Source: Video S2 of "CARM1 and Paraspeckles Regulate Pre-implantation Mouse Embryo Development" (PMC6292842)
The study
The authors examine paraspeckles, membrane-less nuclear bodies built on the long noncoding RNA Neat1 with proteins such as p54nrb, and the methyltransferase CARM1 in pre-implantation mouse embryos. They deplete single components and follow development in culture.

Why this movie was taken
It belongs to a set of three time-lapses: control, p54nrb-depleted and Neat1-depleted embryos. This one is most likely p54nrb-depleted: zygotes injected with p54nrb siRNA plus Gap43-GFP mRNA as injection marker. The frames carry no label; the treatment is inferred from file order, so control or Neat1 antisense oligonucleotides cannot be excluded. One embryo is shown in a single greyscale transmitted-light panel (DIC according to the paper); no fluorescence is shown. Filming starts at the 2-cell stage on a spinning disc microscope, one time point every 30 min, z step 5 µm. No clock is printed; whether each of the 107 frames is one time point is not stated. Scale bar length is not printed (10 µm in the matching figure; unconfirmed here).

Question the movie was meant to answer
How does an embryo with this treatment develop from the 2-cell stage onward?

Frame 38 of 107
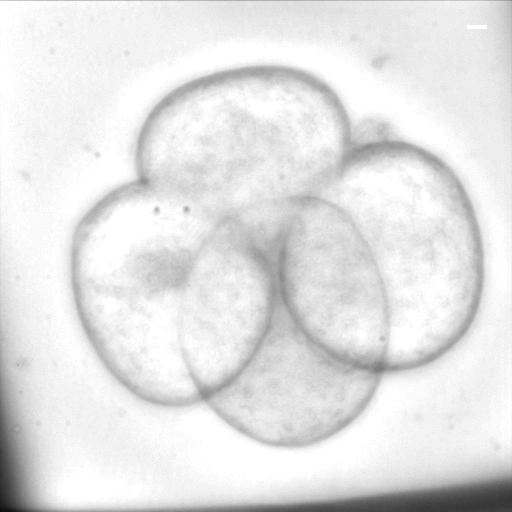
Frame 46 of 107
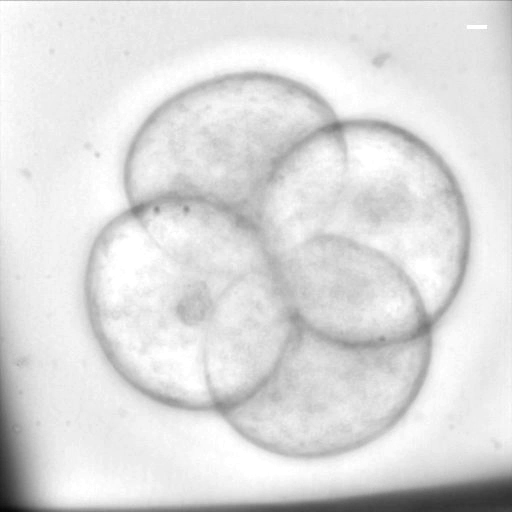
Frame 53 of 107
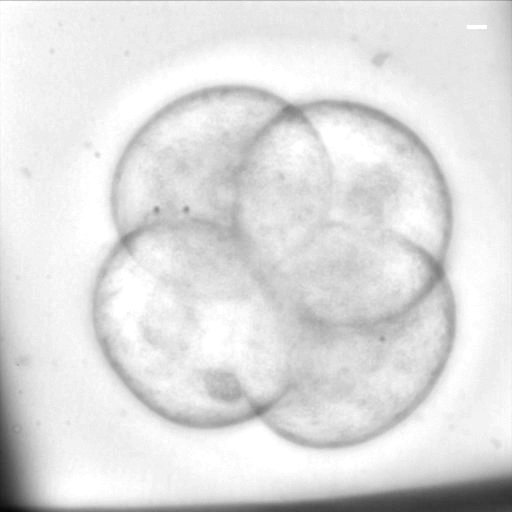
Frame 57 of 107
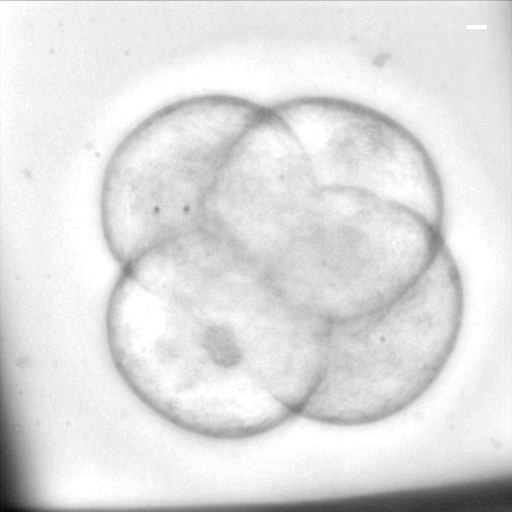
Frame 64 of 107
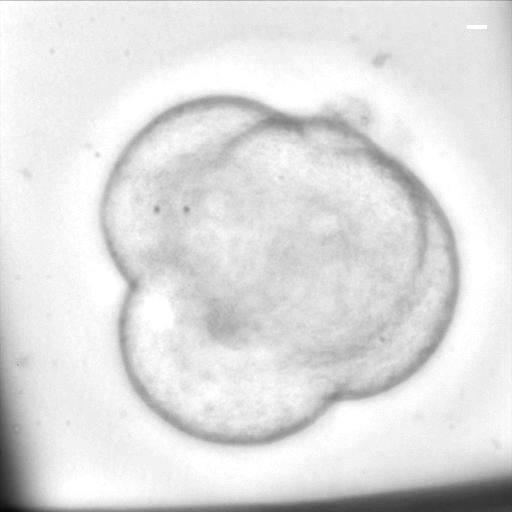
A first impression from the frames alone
The delay seems confined to the 4-cell stage: about 18.5 h there, then a near-normal next interval. Four blastomeres are complete at frame 38 and the first third-round division appears at frame 75, about 18.5 h at one frame per 30 min. According to the notes, the probable control took about 13.5 h. The interval from the third round to probable fourth-round rounding is then about 14 h here (frames 75 to 103), against about 13 h in the control. The extra time therefore falls mainly in one cycle rather than in all of them. From other work, this is the stage at which CARM1 differences between blastomeres are reported. A link to paraspeckle loss is inference: there is one embryo per film and the treatment is inferred.

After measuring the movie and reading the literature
Both depleted embryos linger at four cells
In 2 of 2 filmed depleted embryos (one lacking p54nrb, one lacking Neat1) the four-cell stage lasted about a third longer than in the single filmed control (35-38 frames against 27), but both were already late leaving the two-cell stage, so the delay is not confined to four cells and its cause is untested.

The decisive tests cannot be run here: the other filmed embryos were not released, the start of the 2-cell stage was not filmed, and nothing tests rescue of cycle length. The one check available, whether neighbouring cycles are normal, went against the word 'confined'. The long wait at four cells itself is real: it is longer than the single control in 2 of 2 depleted embryos.

Figure 5C labels these same embryos, so the main film is the p54nrb knockdown, mmc2 the control and mmc4 the Neat1 knockdown. All three share illumination dips at the same frame numbers. They were very probably filmed together, so frame numbers can be compared.

The control had four cells at frame 23 and began its third round at 50, an interval of 27 frames. The p54nrb embryo divided at 36 and 38 and cleaved again from 74, giving 36 to 38. The Neat1 embryo divided at 27 and 30 and began the next round at 65, giving 35 to 38. Peaks of registered image change agree within a frame or two. The following interval was 26-27 frames in the control, 29 and 31 in the depleted embryos. So four cells is stretched by 30-41%, the next cycle by 7-19%.

Against the first reader's reading, both depleted embryos were already late at the previous cleavage, by 13-15 and 4-7 frames. In the p54nrb embryo that is half or more of its final lag. That cycle may have been affected too, or the embryos were younger.

One event is undecided. A cell bulges out of the p54nrb embryo at frames 89-91 and flattens. A very late third-round division would stretch the 4-cell stage further; an early fourth-round one would make the next interval 15 frames, shorter than control. Size fits did not decide it.

Hours are uncertain. The Methods give 30 min: 13.5 h against 18-19 h. The figure's last label implies 25.6 min: 11.5 against 15.3-16.2 h. Its intermediate times fit no constant interval. Another study gives 11.15 h for fresh embryos. Ratios do not depend on this.

The paper reports arrest at 16 to 32 cells, and Figure 5C shows the late third round; I found no cycle lengths in the passages read. What is new is only the interval measurement. Cause and mechanism are untested, and paraspeckles reportedly assemble normally at four cells without Neat1. The safest reading is general slowing of these two embryos, most visible at four cells.

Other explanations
1. Stage-specific lengthening of the 4-cell cycle by paraspeckle loss (about 20%). For: two different depletions give nearly the same interval, and the next is only mildly longer. Against: second cleavage is late in 2 of 2; the 2-cell stage start was not filmed; paraspeckles are reported to assemble normally at 4 cells without Neat1.
2. Chance embryo-to-embryo variation or choice of a slow embryo for display (about 15%). For: one embryo shown per group out of n = 10, 12 and 8. Against: both depleted films agree.
3. Younger embryos at the start of filming. Could explain the early lag and would leave 4 cells as the first affected cycle; cannot itself lengthen the 4-cell interval. Untestable here; included in the shares above.
4. Uneven or unsynchronised frames (under 5%): opposed by shared illumination events; the non-linear times printed in Figure 5C keep it from being zero.
5. Reagent or light toxicity. Rescue by p54nrb mRNA argues against reagent toxicity for the arrest, but cycle length was not reported for it; included in the shares above.

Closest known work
Nearest: PMC6292842 (source, opened): same embryos, reports arrest and shows the late third round in Figure 5C stills. Left as new: only the interval measurements, and that the lag starts before 4 cells and is largest at 4 cells among the filmed cycles.
PMC13186011 (opened, passages): mouse time-lapse with interval analysis, 4- to 8-cell 11.15 h fresh against 11.58 h vitrified. Same measurement, different cause, much smaller effect.
PMC11402786 (opened, passages): Nono, Pspc1 or LincGET depletion changes Carm1 splicing in 2- to 4-cell embryos; paraspeckles assemble normally at 4 cells after Neat1 ablation, against a simple paraspeckle-loss reading of the Neat1 film. No cycle lengths in the passages read.
PMC3123354 and PMC11180621 (opened, passages): SAC depletion alters mitotic timing; maternal age alters cleavage timing. Related in kind only.
PMC10646084 (opened, passages): developmental speed by time-lapse; no 4-cell interval in the passages read.
PMC5270673 and PMC4018278 (not opened, search abstracts only): changed NONO level causes senescence, PSPC1 loss reduces growth, in cultured cells.

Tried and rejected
Automatic outline solidity failed for the control and partly for Neat1 because of the well edge and segmentation flips; not used. Figure 5C times as a clock: rejected as inconsistent with the frames. Circle fits to decide whether the cell at frame 89 was an undivided 4-cell blastomere: inconclusive, and several fits failed visibly. Repeated frames: none found. 'Confined to the 4-cell stage': rejected by the late second cleavage in both depleted films.

